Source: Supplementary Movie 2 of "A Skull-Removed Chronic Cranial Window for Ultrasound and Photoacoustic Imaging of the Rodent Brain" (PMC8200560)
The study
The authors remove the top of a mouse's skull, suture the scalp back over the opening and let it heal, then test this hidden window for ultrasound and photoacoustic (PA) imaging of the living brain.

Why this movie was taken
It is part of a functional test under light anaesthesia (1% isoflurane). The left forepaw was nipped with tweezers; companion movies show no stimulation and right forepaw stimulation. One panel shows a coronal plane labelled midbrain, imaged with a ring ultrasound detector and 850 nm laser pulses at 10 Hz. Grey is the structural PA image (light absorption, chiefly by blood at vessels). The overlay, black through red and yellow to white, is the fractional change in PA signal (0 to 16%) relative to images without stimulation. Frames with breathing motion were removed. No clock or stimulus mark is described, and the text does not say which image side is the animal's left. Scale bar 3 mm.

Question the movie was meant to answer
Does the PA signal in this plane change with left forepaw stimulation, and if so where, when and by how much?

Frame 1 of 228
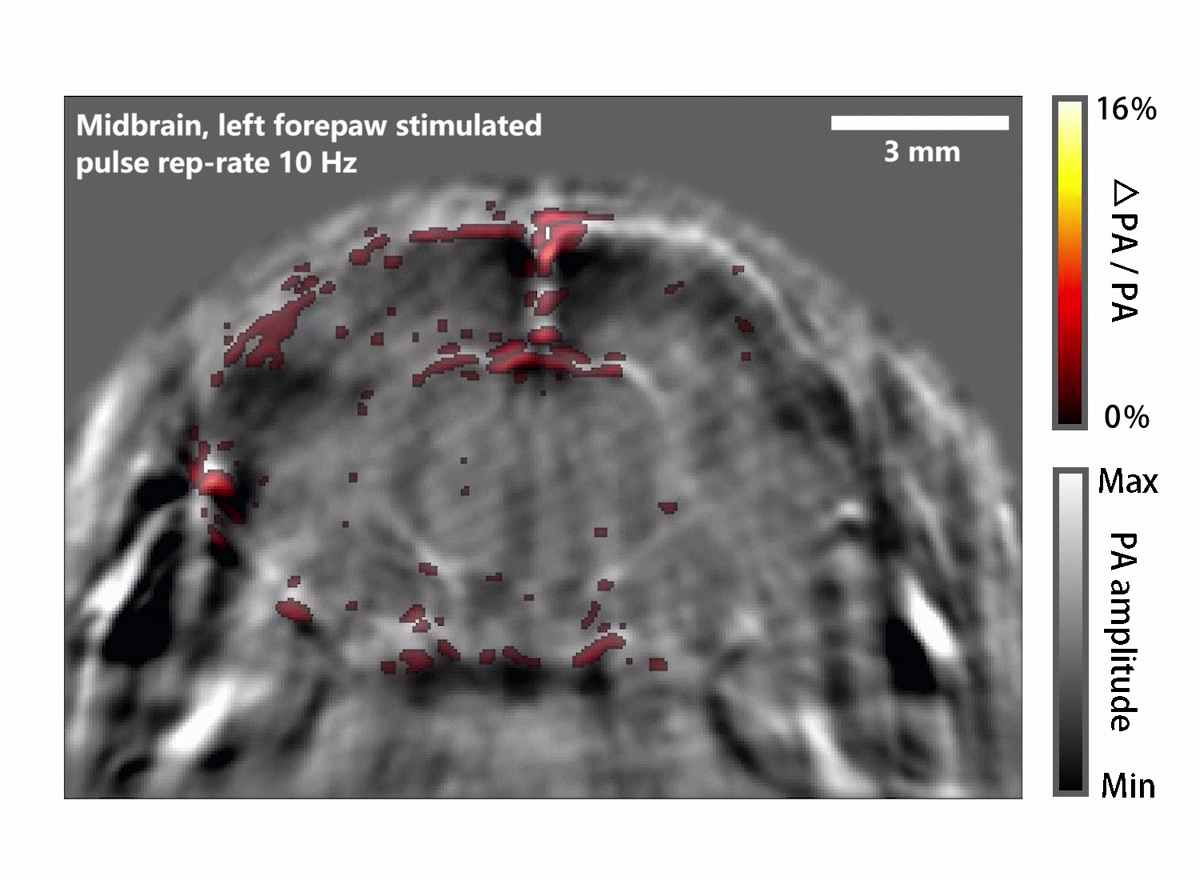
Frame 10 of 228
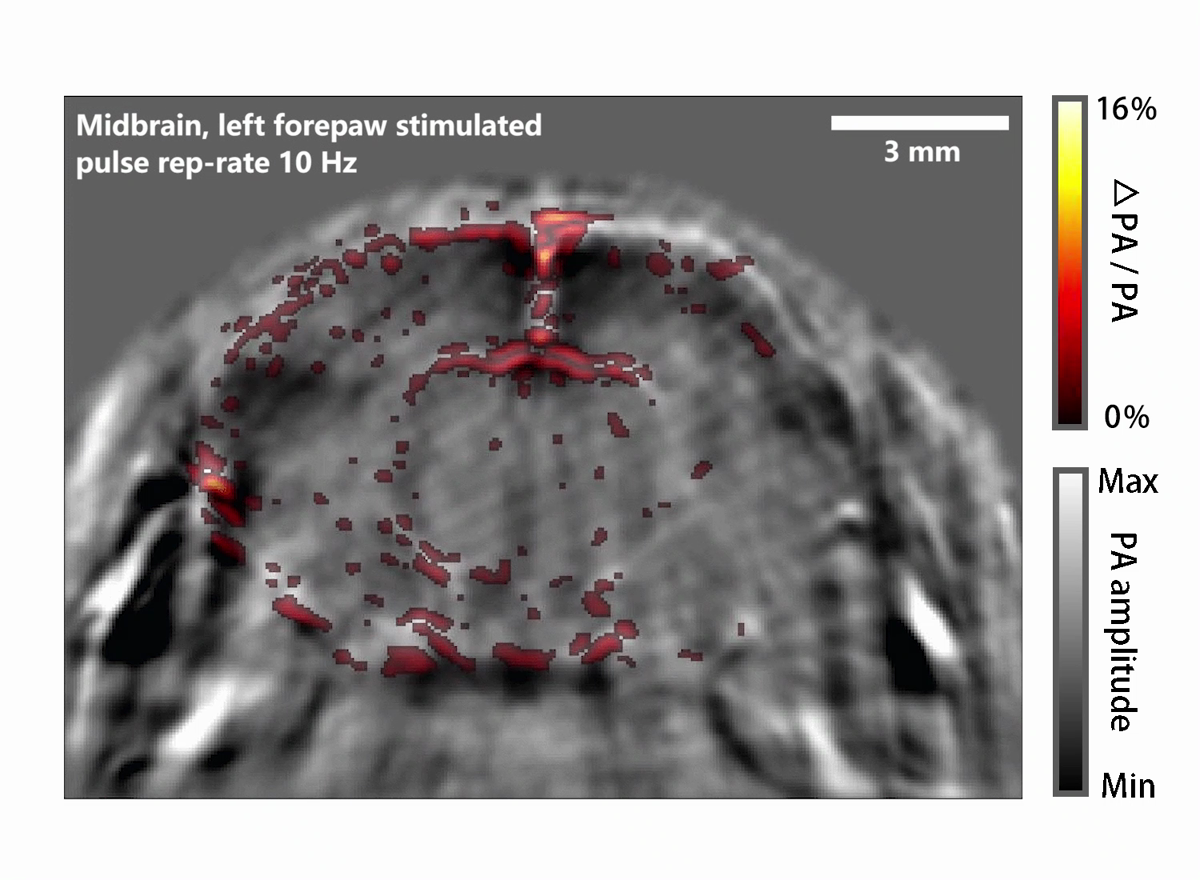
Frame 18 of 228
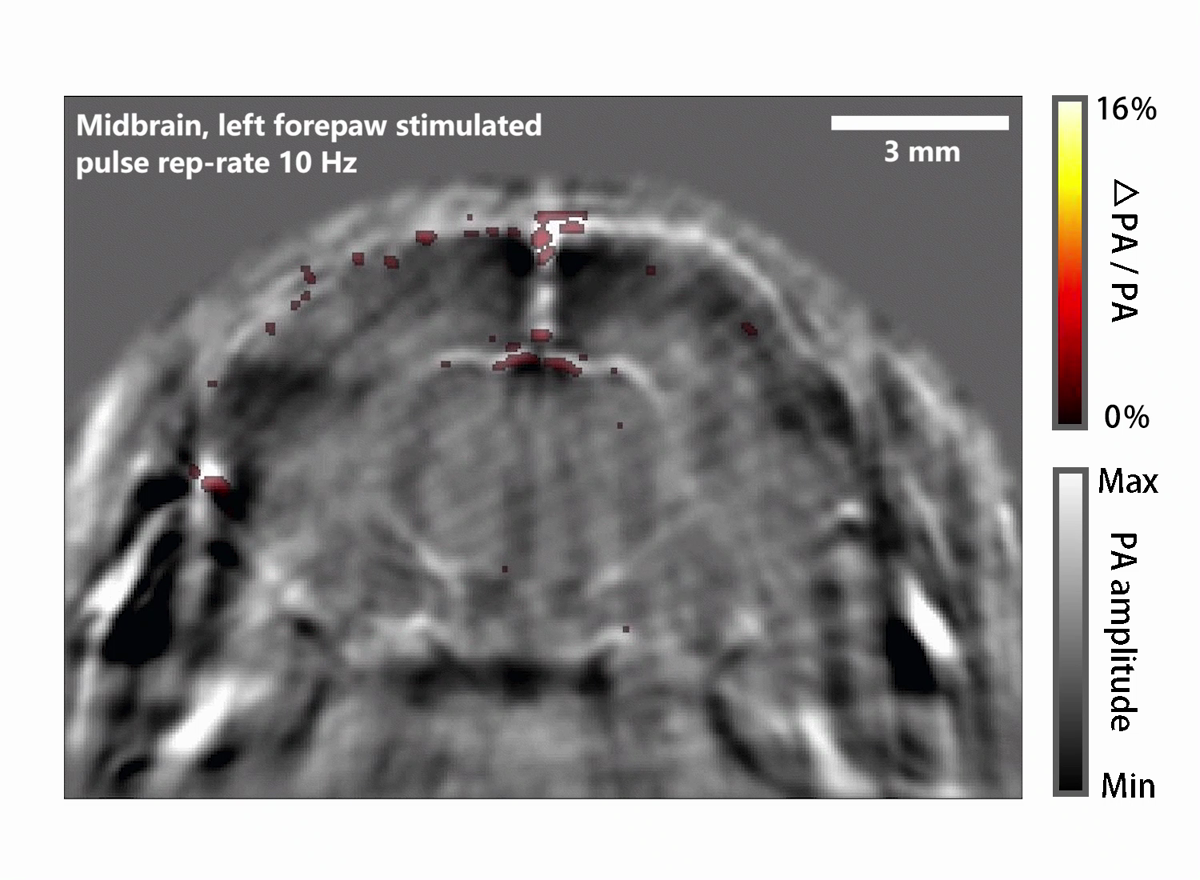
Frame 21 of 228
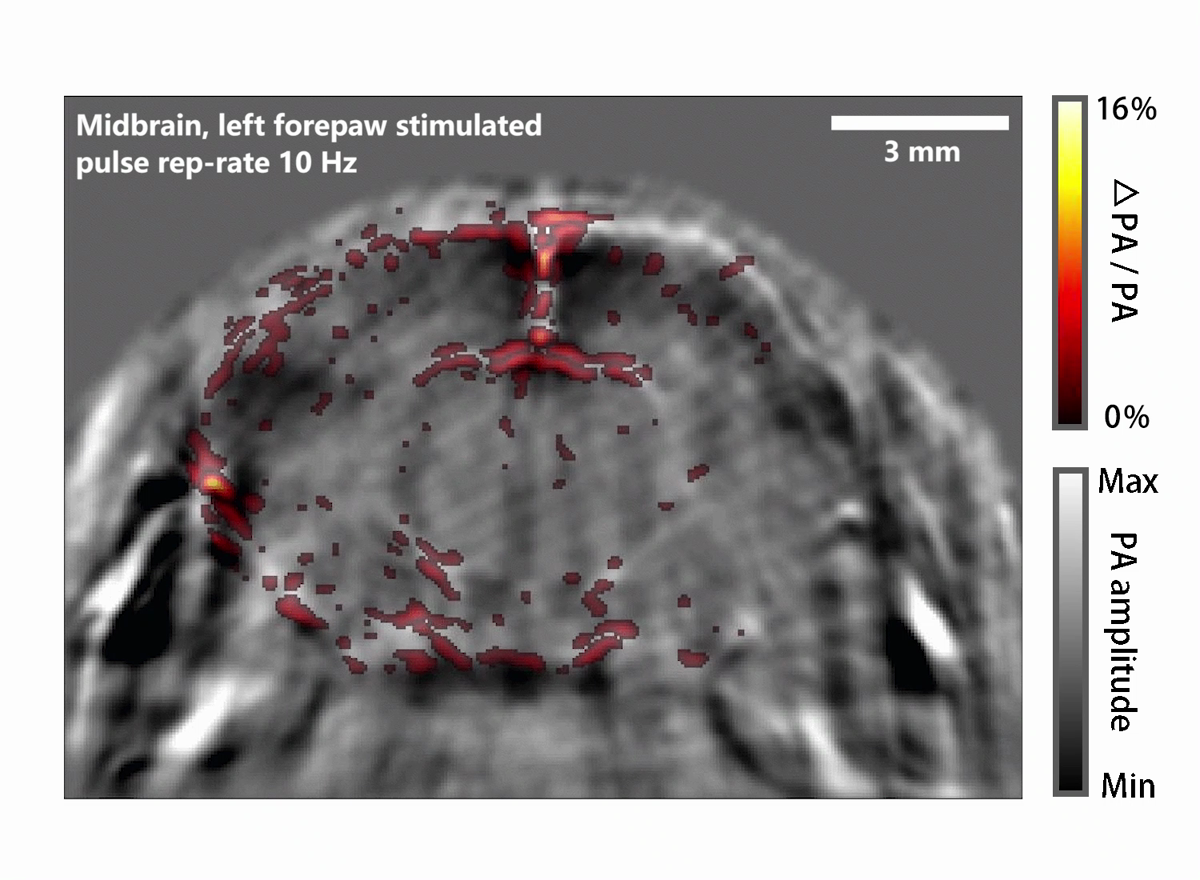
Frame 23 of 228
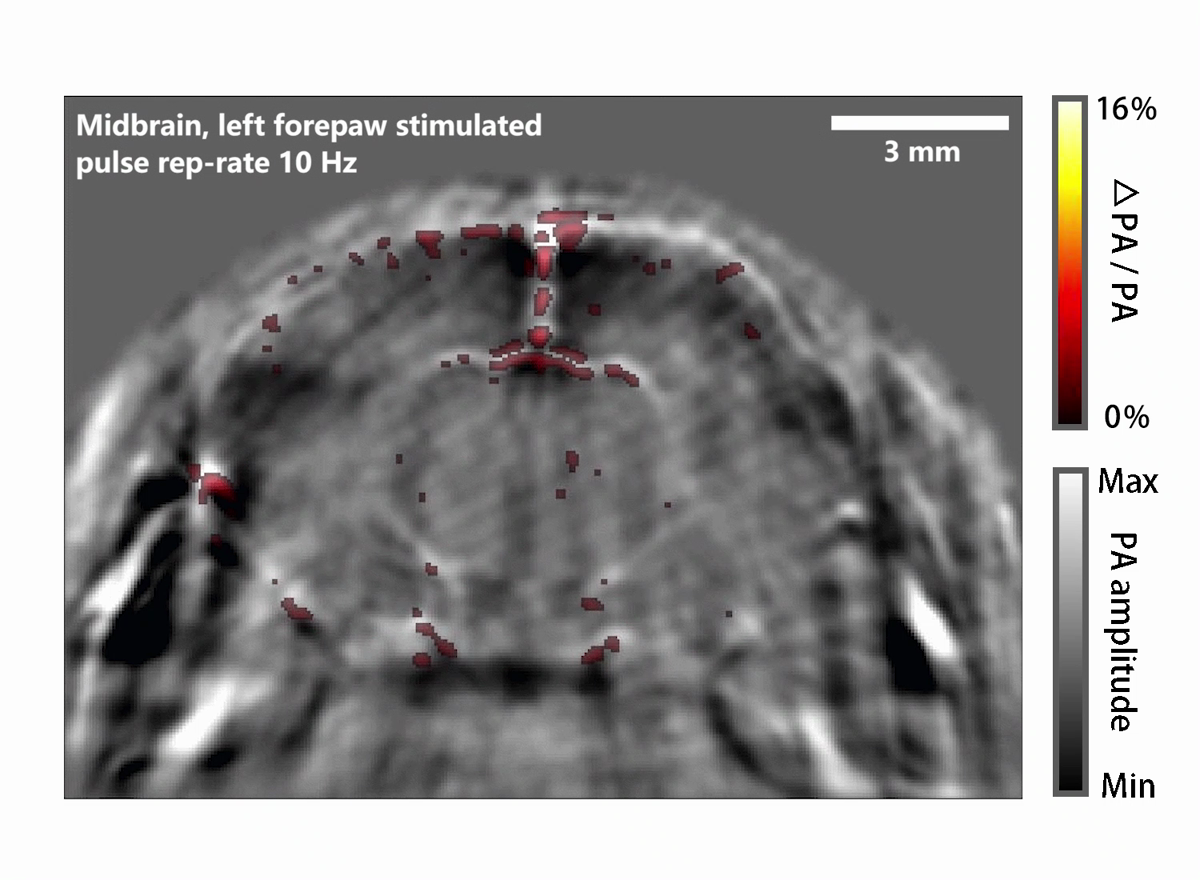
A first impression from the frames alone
The favoured hemisphere seems to depend on which paw was nipped. Seen in frames: outside the midline, gains outline one hemisphere in nearly every raised image (for example 10, 21, 45, 52, 111, 142, 188), while the opposite cortex has only specks. Per my earlier notes, the right-paw companion favours the other side. Fixed uneven light or vessel anatomy cannot reverse with the paw. Inference: either a lateralised blood response or a head tilt caused by pulling one paw. The hemisphere-wide, vessel-bound outline is not what a focal forepaw cortex response should look like in a midbrain-level plane.

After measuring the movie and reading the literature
Brightened brain half switches with the nipped paw
In single recordings, the blood-related signal rose mostly on one side of the brain image when the left paw was nipped and on the other when the right paw was nipped; the authors already report this as an opposite-side brain response, and whether the cause is brain activity or a slight head shift could not be settled.

What cannot be tested comes first. The grey background is static inside each movie, there is no stimulus mark or sham tug, and each paw and plane has one run. The cause of the pattern is therefore untested.

What is seen. The favoured side follows the paw in all three stimulated movies opened. With the left paw, image-left has more gain in 86 of 88 images; with the right paw it wins in only 7 of 82 (midbrain) and 12 of 88 (hindbrain). Two resting movies are almost empty, though the faint resting hindbrain overlay is itself lopsided at the outer edge. Fixed light or anatomy alone cannot explain a side that follows the paw.

The left-paw display exaggerates the effect. Colour stops about 1.5 mm short of the edge reached in the right-paw movies, with none beyond. At equal distances from the midline the left-paw bias is only two- to threefold, and 64 of 86 images in the dorsal band. A display mask is my inference.

It is not new. The paper says the contralateral side lit up and plots both cortices separately in Figure 8. Its labels make image-left the animal's right.

Is it brain activity? In the nearest independent study opened, optoacoustic responses to paw stimulation were focal and peaked near 20 s. Here gains outline a whole hemisphere, both sides and the skull base rise together, and successive images are nearly unrelated in two of three movies; the hindbrain movie is an exception at 0.48.

I tested whether a small head shift could do this by moving a background left uncoloured on the favoured side. For the left paw it can: a half-degree tilt with a 25 um shift matches the map at 0.61, against 0.19-0.27 for simple vessel brightening. For the right paw it fails to win: 0.41 against 0.46-0.50, with no opposite tilt and hardly any side bias in the best move. Many moves were tried against one brightening map, so even the left-paw result is generous to motion. Rotation between paw backgrounds is about 0.1 degree, and a sideways shift did not leave the expected reversed gradients.

Judgement. Seen: a paw-dependent side in three movies of one demonstration. Inferred: a mechanical or coupling change about 40%, the authors' contralateral response about 30%, a systemic or pulsatile vascular component about 20%, the rest display or laser effects. Raw signed images with a touch-free stimulus and sham tug would decide. Interest is low because the observation is the paper's own.

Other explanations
1. Real contralateral haemodynamic response, the authors' reading (about 30%). For: the side follows the paw in 3/3 movies, is quiet at rest in 2/2, sides match contralateral by the Figure 8 labels, and in Video 3 a gain proportional to vessel brightness on one side fits as well as or better than motion. Against: no focal forepaw patch, skull-base and midline gains, sides locked together, near-random timing in 2/3, one run per condition.
2. Systemic or pulsatile vascular response, alone or with a position offset (about 20%). For: sinus and base join in; 10 Hz sampling can alias the heartbeat (inference); unilateral forepaw heat gave strictly bilateral BOLD in PMC4423852. Against: by itself it should not choose a side by paw.
3. Region mask, threshold and gains-only display (about 5% as sole cause; probably enlarges the left-paw result). For: cut-off at column 387. Against: bias remains in the symmetric band and reverses in Videos 3 and 6.
4. Fixed uneven light or anatomy alone: not compatible with 3/3 reversals following the paw.
5. Laser energy jitter alone (under 5%): would not choose a side by paw; normalised to an ink tube.

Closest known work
Nearest: the source, PMC8200560 (opened): the same observation, already interpreted as contralateral activation; it cites Avanaki 2013 and Yao 2015 (not opened). Nearest independent paper: PMC7283916 (passages opened): optoacoustic paw stimulation in mice under 1-1.5% isoflurane, n = 4; same contralateral rule, but focal hindpaw cortex and ~20 s time-to-peak with timed electrical stimuli. PMC4423852 (passages opened): unilateral forepaw heat, strictly bilateral BOLD and a systemic confound; opposite lateralisation. PMC10493293 (passages opened): contralateral sensory-cortex BOLD to mechanical stimuli. Seen in search only: PMC9875624, PMC11286379, PMC7317444, PMC3334974. Left as new: nothing biological; only technical cautions about this movie (display cut-off, timing, edge pattern).

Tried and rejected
Within-movie motion tracking: impossible, static background. Early phase-correlation shifts between rest and stimulated movies: low correlations, replaced by block matching, whose offset and ~1.4% scale difference may be cropping, so no head movement claimed. Gradient-sign test for sideways shift: did not reverse cleanly. Mirror test: 0.62 direct, 0.60 mirrored, uninformative. Forward motion simulation: favours motion in main, against it in Video 3; not run for Video 6 because no uncoloured companion background was available. Right lateral vessel correlation undefined in main, never coloured.

